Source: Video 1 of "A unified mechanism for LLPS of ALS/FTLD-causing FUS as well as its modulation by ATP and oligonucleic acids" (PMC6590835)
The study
The authors use NMR and differential interference contrast (DIC) microscopy to study liquid–liquid phase separation of FUS, an RNA-binding protein linked to ALS and frontotemporal dementia. They test the purified protein and its separate domains, alone or with ATP, AMP, adenosine, a 12-base RNA or two 24-base single-stranded DNAs.

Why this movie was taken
It is the reference condition, with no nucleic acid added, for a set of movies of full-length FUS with RNA or DNA at different ratios. The sample is purified, untagged, recombinant FUS (526 residues) in solution; there are no cells. Methods conditions: 50 µl sample, 20 µM protein, 5 mM sodium phosphate, pH 6.0, 1 mM MgCl2, with ZnCl2 also added, 25 °C. Imaging is label-free DIC, so grey levels show optical contrast, not a marker. Single panel; the black side bars are not sample. No clock or scale bar is visible in the frames supplied; frame interval and playback speed are not stated.

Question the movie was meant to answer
Does full-length FUS alone form liquid droplets under these conditions, and if so, how many, how large, and how do they behave over time?

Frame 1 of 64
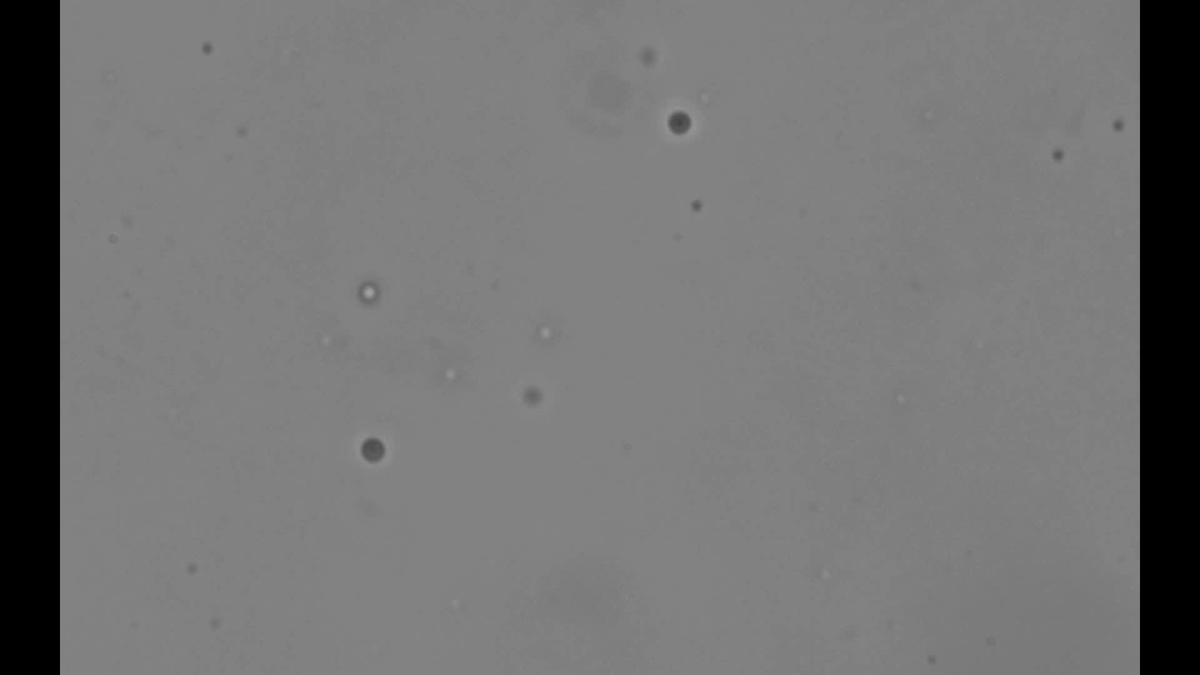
Full-length FUS has already separated into a few protein-rich droplets suspended in a dilute protein solution, with no RNA or DNA to help. The frame shows about a dozen distinct, sparse bodies: two larger discs, one near the top and one lower left, with smooth circular outlines, plus smaller round ones and fainter specks. Roundness is what surface tension gives a liquid, but one still image cannot prove fluidity; fusion and relaxation would. Some bodies have bright centres and others dark ones, most likely because they float at different depths, so apparent sizes and counts are approximate.

From other work, FUS combines a tyrosine-rich, prion-like N-terminal domain with arginine/glycine-rich (RGG) regions, an RRM and a zinc finger. Many weak contacts, notably tyrosine–arginine cation–π pairs, link the chains into a condensed phase that still exchanges molecules with its surroundings. The added zinc presumably keeps the zinc finger folded. Nucleic acids bind the RRM, zinc finger and RGG regions, so they could bridge FUS molecules or, in excess, compete with the contacts between them.

This movie sets the baseline: how many droplets FUS makes alone, and whether they drift, merge, grow or settle. The wide spaces between them suggest that the condensed phase occupies little of the volume.

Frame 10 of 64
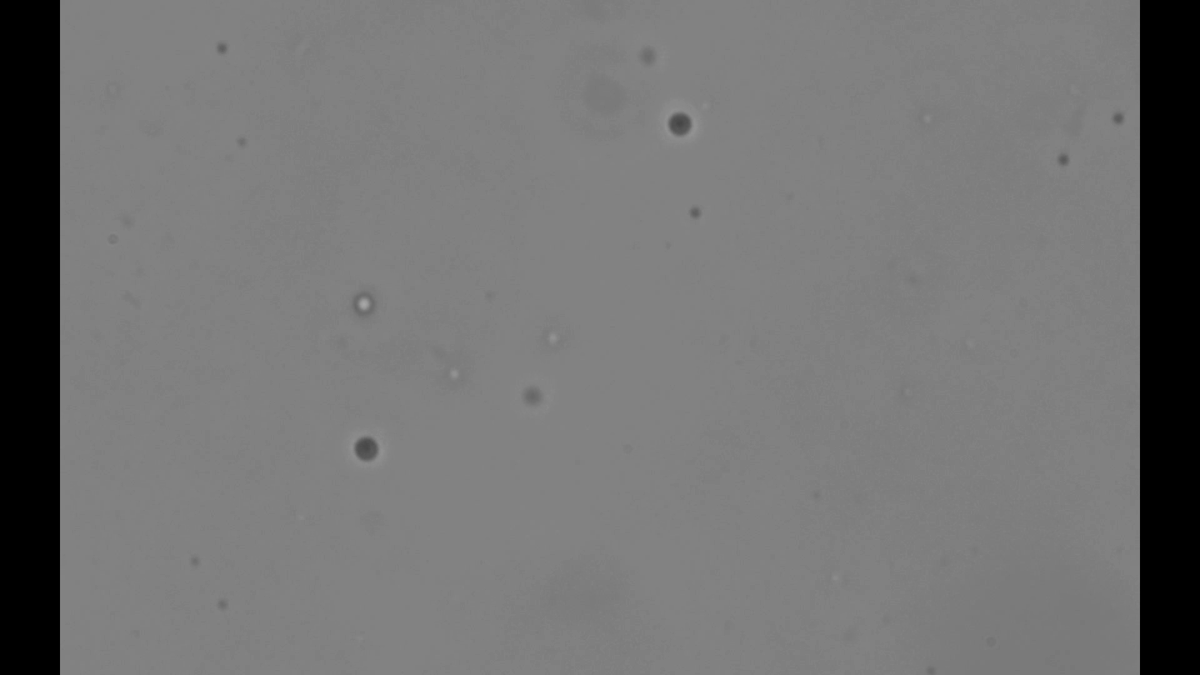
The FUS droplets are wandering independently through the dilute phase, and none visibly merges, grows or dissolves. Their displacements do not share a direction: one small droplet near the upper left shifts right, two near the lower left climb, the bright-centred droplet sinks across the field, and the two at the right edge move opposite ways. Averaged over all the droplets, the movement is indistinguishable from zero. This points to Brownian motion more than bulk flow. The two large dark droplets mostly move less, one hardly at all, as expected if drag rises with radius, although surface contact could also slow them. Faint bodies fade or sharpen, probably by drifting in depth.

The two large droplets keep their diameter to within about a twentieth and stay round, so any exchange of FUS with the solution appears balanced over this interval. With such wide spacing, encounters should be rare, so the lack of fusion says nothing against fluidity.

The droplet count needs trimming. A faint ring at the left never moves and sits at the same place in a companion movie of another sample, so it is dirt in the optics, not FUS. Two blurred grey bodies also stay fixed but are absent from the companion movies, so they belong to this slide: probably droplets stuck to the glass, or debris.

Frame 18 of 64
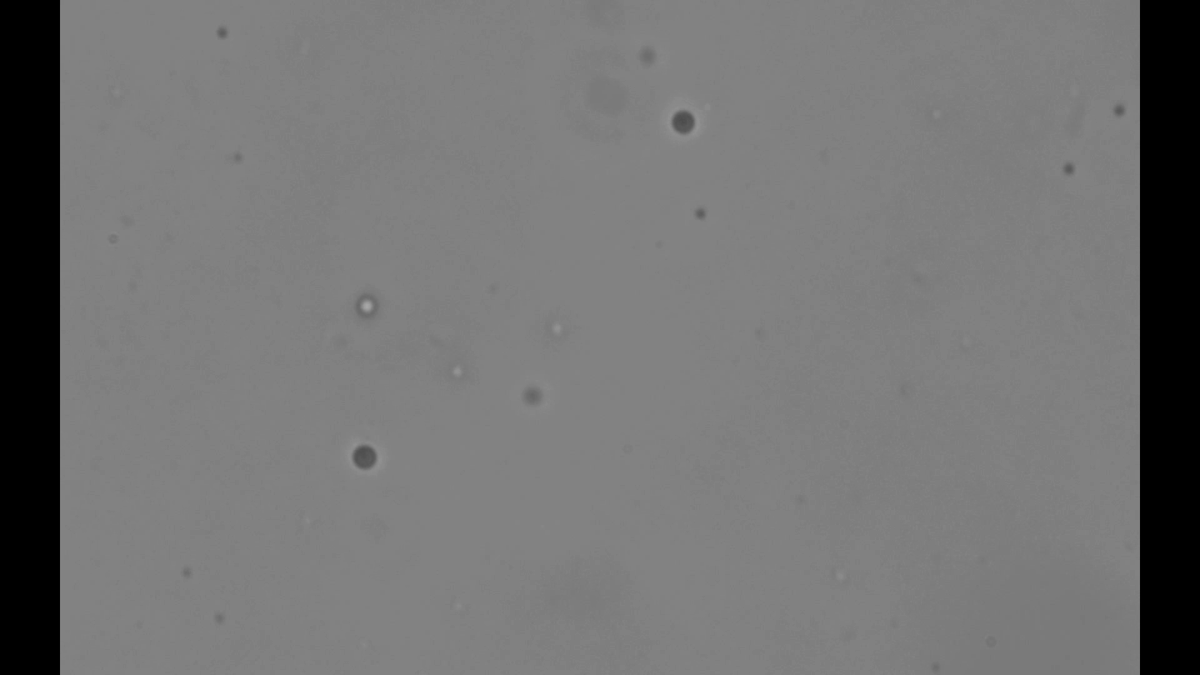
The FUS droplets are still diffusing as separate bodies, and their changing paths strengthen the Brownian reading. Both small droplets near the lower left now descend, although both had been climbing; the small upper-left droplet that had shifted right now rises; and the bright-centred droplet, which was sinking, barely moves. The upper large droplet edges right and then partly back. The lower large droplet descends by about a third of its own width, so it is probably not anchored to a surface.

Several mobile droplets in the centre and right also shift slightly rightward, but small ones at the left go the other way, and the average over the whole population is indistinguishable from zero. A weak local flow may add to the diffusion, but no current carries all the droplets. Stage drift is excluded, because the two blurred grey bodies, which belong to this slide, stay fixed.

No contact, fusion or clear growth is visible. The condensed FUS therefore shows no detectable net growth or dissolution and no clumping, but fluidity remains untested because no droplets have met.

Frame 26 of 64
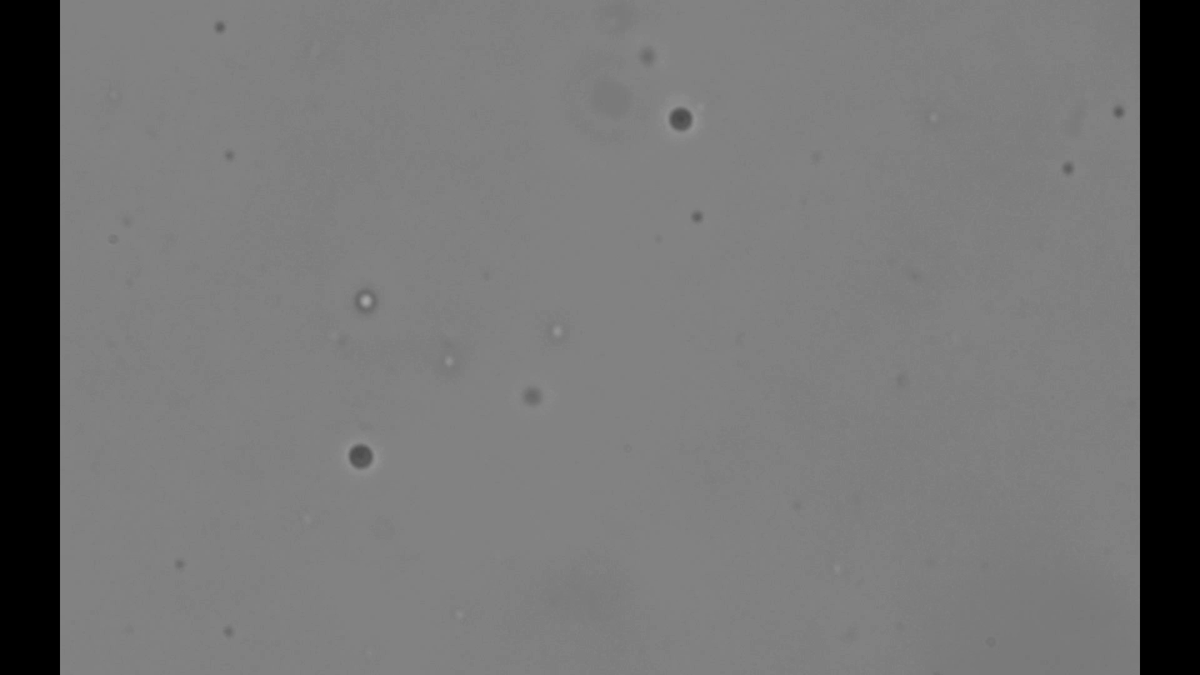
The FUS droplets keep wandering separately through the dilute phase. The two small lower-left droplets, which had been descending together, now part: one climbs leftward while the other sinks rightward. Smaller bodies generally travel farther. A small bright speck between the bright-centred droplet and the nearer grey body moves about three times as far as either large droplet, consistent with Stokes–Einstein scaling, where larger radius means slower diffusion. Single displacements still vary widely, as thermal motion requires: the two small right-edge droplets end almost where they began.

Many in-focus droplets now have a small leftward component, opposite to the last interval, so any local flow is not steady. The two blurred grey bodies remain fixed, which again argues against stage drift. Two broad, out-of-focus shadows beside the upper large droplet shift slightly right; if they are droplets at another depth, flow may differ between layers, but this is a guess.

The large droplets keep their round outlines and diameters, and no contacts occur. The condensed phase therefore shows no net growth or dissolution, while its ability to fuse remains untested.

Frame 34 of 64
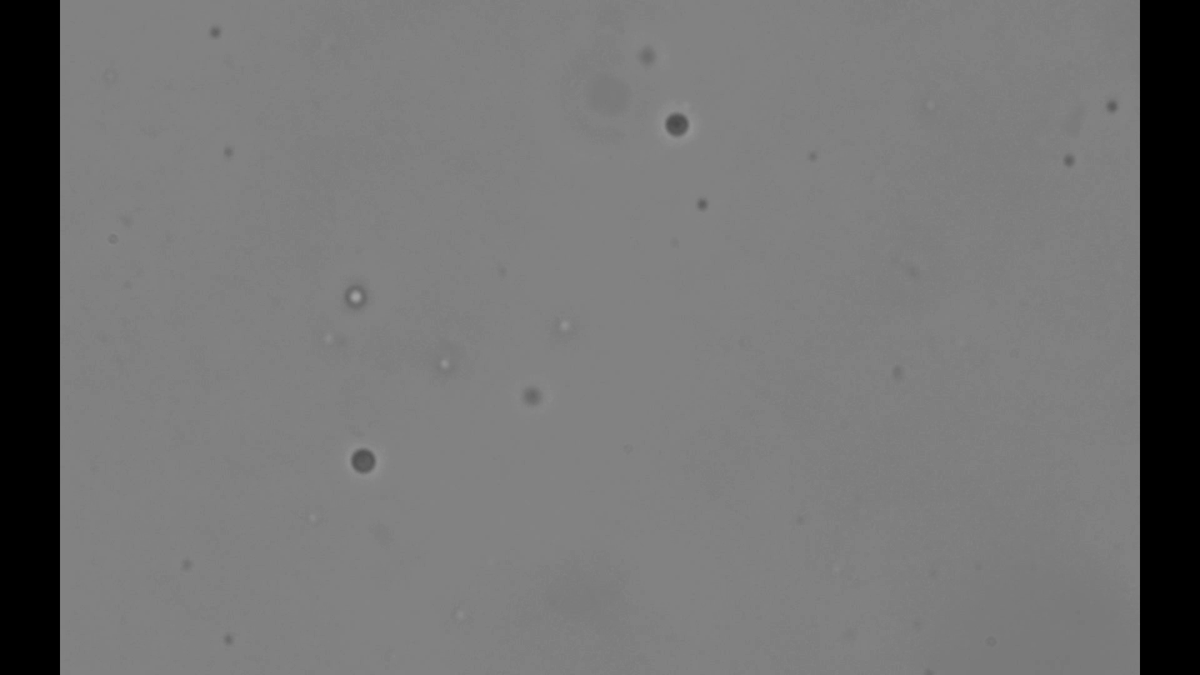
The FUS droplets remain separate and keep diffusing, with no shared direction over this interval. The bright-centred droplet shifts left while the fainter bright body to its right moves right. The small droplet beneath the upper large one travels two to three times as far as either large droplet, again matching slower diffusion at larger radius. The broad shadows beside the upper large droplet now edge left, reversing their earlier shift, so my guess of different flow between layers loses support.

A clarification: "sinking" and "climbing" in earlier notes meant movement within the image. On a conventional stage gravity acts along the focus axis, so settling should appear as defocus. The upper large droplet stays dark and sharp, but near the end of this interval the lower one turns slightly paler at its centre, leaving a faint dark rim, while its outline widens by about a twentieth. The fixed grey bodies keep their contrast, so the microscope's focus has not shifted; the droplet itself is probably starting to move in depth. A faint speck right of the upper large droplet sharpens, probably by drifting into focus rather than by recruiting FUS.

Both large droplets stay round, and none meet, so fusion remains untested.

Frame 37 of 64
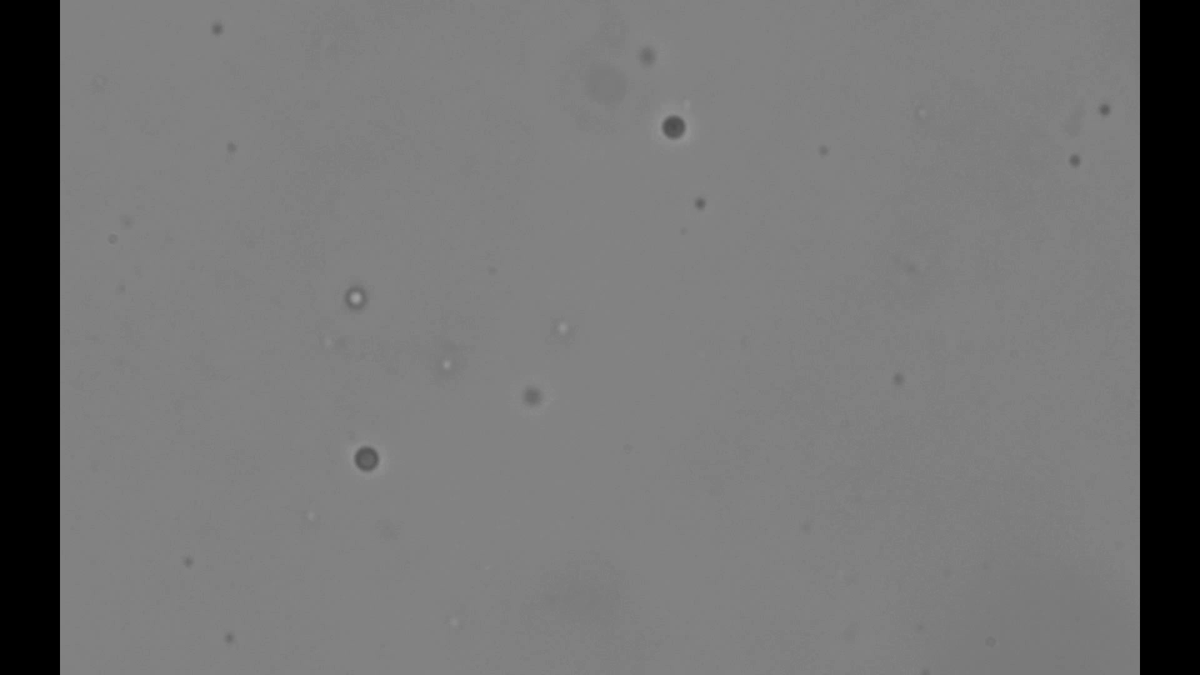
The FUS droplets keep diffusing as separate bodies, and this short interval shows the irregular path expected of thermal motion. The bright-centred droplet steps away by a fraction of its width and then largely returns, so its net movement understates how far it travelled. The two small droplets at the right edge draw closer but stay about six diameters apart. With no coordinated movement elsewhere, this looks like a chance approach rather than attraction.

The lower large droplet continues to pale at its centre inside a darker rim, while the upper one stays uniformly dark. Because only one droplet changes and the fixed grey bodies do not, this is most likely that droplet's own drift in depth. The broad shadow beside the upper large droplet moves farther than either large droplet, which makes it more likely a mobile droplet well out of focus, perhaps smaller than its blur suggests, than dirt. A small droplet right of centre sharpens, probably by changing depth.

Neither large droplet changes diameter detectably over this short interval or loses its round outline. The condensed FUS therefore still shows no net growth or dissolution, and fusion remains untested.

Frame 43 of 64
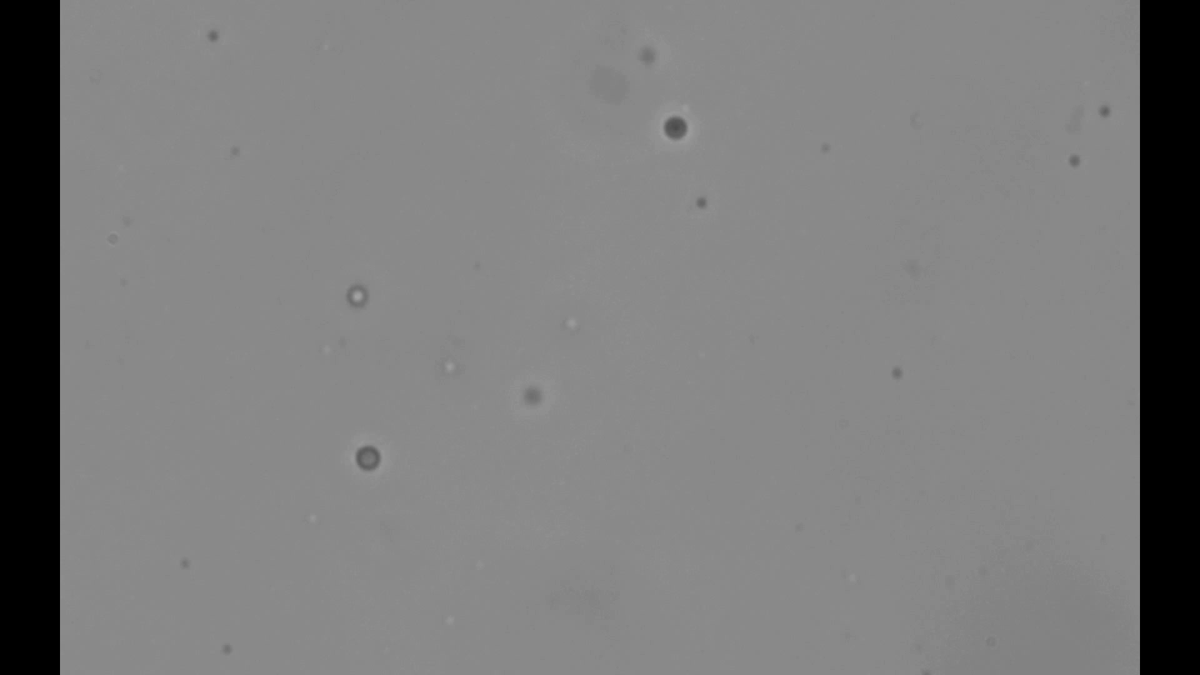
The FUS droplets go on diffusing one by one, and the pair near the right edge now supports the chance-encounter reading. Their gap fluctuates but ends almost where it began, still several diameters wide, so nothing suggests sustained attraction. Elsewhere the small droplets take unrelated paths: one at the lower left moves down the image, while one at centre-right moves up. Such opposite, uneven motion fits thermal kicks better than a shared flow. A bright speck near the centre travels several times as far as either large droplet, in keeping with size-dependent drag.

The lower large droplet pales further inside its dark rim at nearly constant width. The whole field also begins to brighten here, a lamp or exposure change, but that is not the cause: relative to background, the upper large droplet and the fixed grey bodies keep their contrast. A change in that droplet's depth is likelier than a change in its protein content.

Two faint encounters deserve watching. A dim speck drifts up beside the small droplet beneath the upper large one, and a very faint body closes on a larger faint one right of centre, briefly making it look elongated. Both are too dim to tell contact from overlap at different depths. The well-resolved droplets still do not meet, so fusion remains untested.

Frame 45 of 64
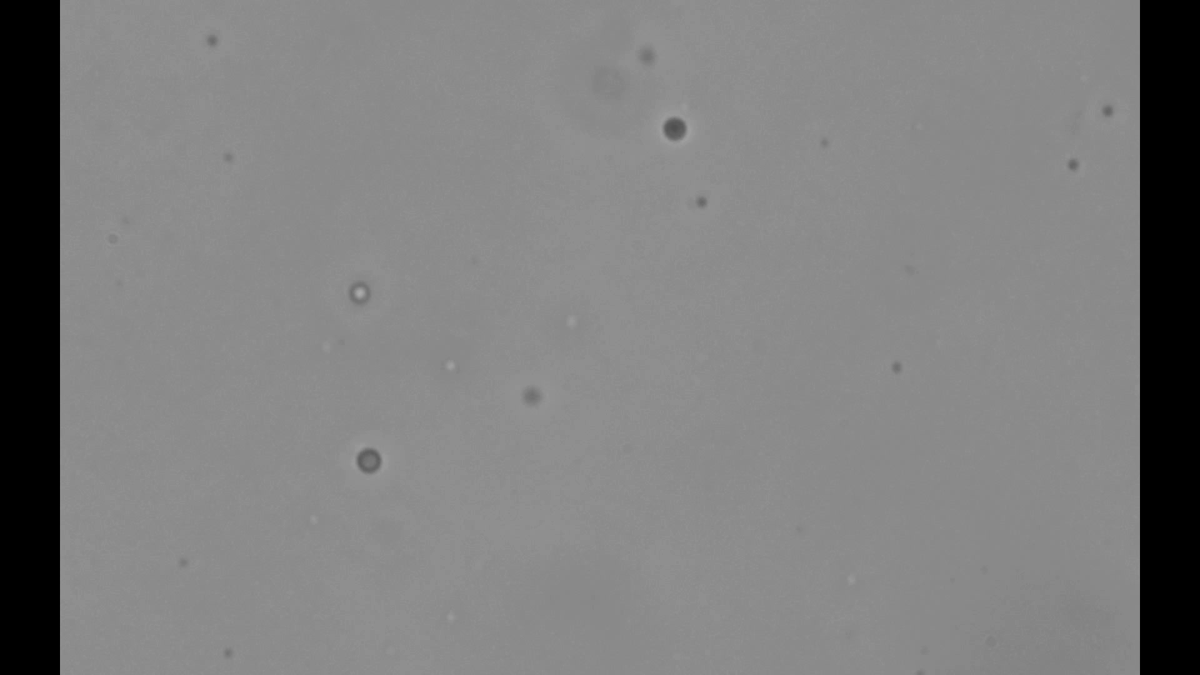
The FUS droplets keep jittering independently, and over this single recorded step none clearly merges, grows or dissolves. The two small droplets at the right edge move slightly apart, which again argues against sustained attraction. Two small droplets at the upper left move down the image while one at centre-right moves up. Several of these small droplets shift at least twice as far as the large ones, as expected for size-dependent drag.

The dim body that had been drifting toward the small droplet below the upper large one now overlaps its edge in projection. The small droplet keeps its size and round shape, so nothing shows that the two have joined; they may simply lie at different depths. The broad shadow beside the upper large droplet looks briefly paler in the middle, but its contrast is too low, and the field is still brightening too fast, to read this as a change of depth.

Both large droplets stay round at the same diameter, so the condensed phase appears steady and fusion remains untested.

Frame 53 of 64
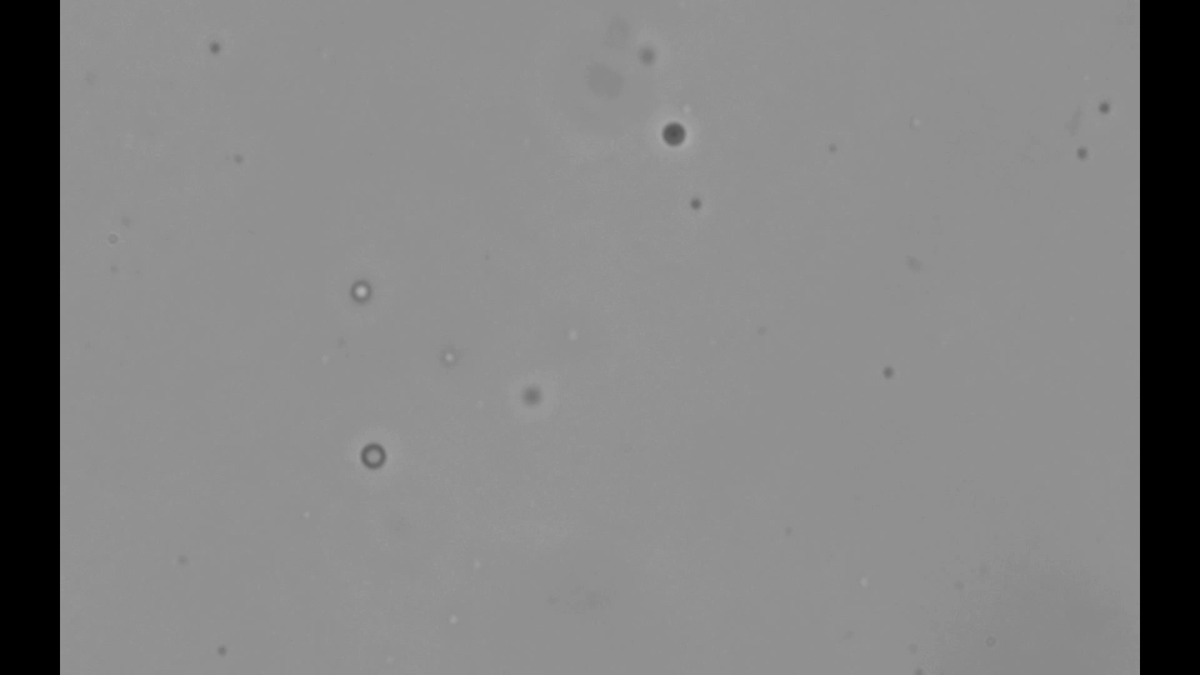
The FUS droplets go on diffusing separately, and some are evidently also moving through the depth of the solution. The lower large droplet's centre pales until it matches the background, inside a dark rim, and its apparent outline widens by a few per cent while staying round. A shift in that droplet's own depth is the likeliest cause: the bright-centred droplet has looked similar from the start, while the upper large droplet stays dark and the fixed grey bodies keep their contrast, so neither the microscope's focus nor the brighter field explains it. A dilute cavity forming inside cannot be strictly excluded.

The right-edge pair closes its gap by about a fifth, mostly because the lower droplet moves. They remain about five diameters apart, centre to centre, so chance still suffices. The lower large droplet shifts about as far as some small ones, a reminder that size scaling holds only on average.

The dim body beside the small droplet below the upper large one is no longer visible, and the small droplet has not grown measurably, so there is no sign that it absorbed its neighbour, although such a faint body might add too little to detect. The faint pair right of centre also separates briefly before overlapping again, which argues that its earlier overlap was not coalescence. Fusion remains untested.

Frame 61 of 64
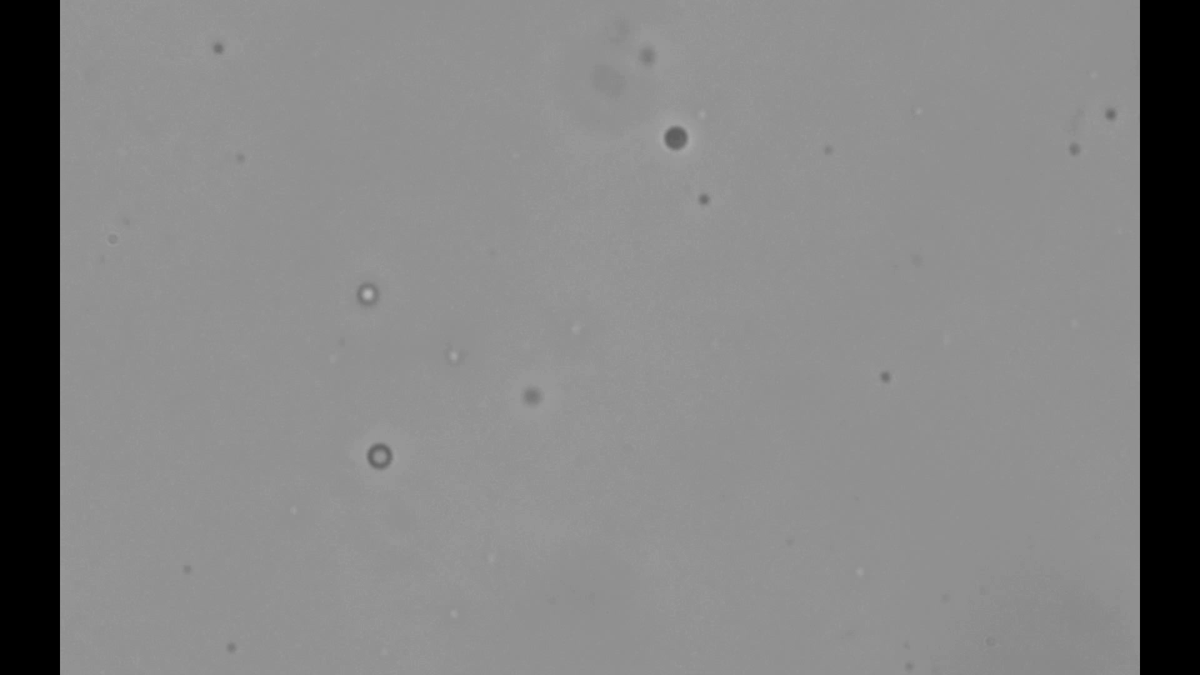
The FUS droplets keep diffusing separately, and the right-edge pair now weighs further against attraction. The upper droplet moves right and down the image, the lower one left and up, so the pair swings around while its spacing ends almost unchanged. The approach seen earlier has not continued, as expected of two independent walkers.

Many droplets on the left, including the bright-centred and lower large ones, shift slightly right, while several on the right go left. A weak local flow is possible, but no uniform current carries the population.

The lower large droplet's centre becomes slightly brighter than the background around the middle of this interval, then greys again, and its apparent width rises and falls with it. This reversal fits a droplet moving through focus and back better than a growing cavity. The upper large droplet now pales a little and its outline widens slightly too, so it may be starting a similar excursion. Its neighbours do not follow in step, which favours separate movements in depth.

A faint body right of centre briefly looks elongated and is compact again by the end, probably because a still fainter neighbour passes beside it; I would not call it fusion. A dim smudge also appears on the far side of the small droplet beneath the upper large one, as if a body had passed it at another depth. Droplet growth and dissolution remain undetectable.

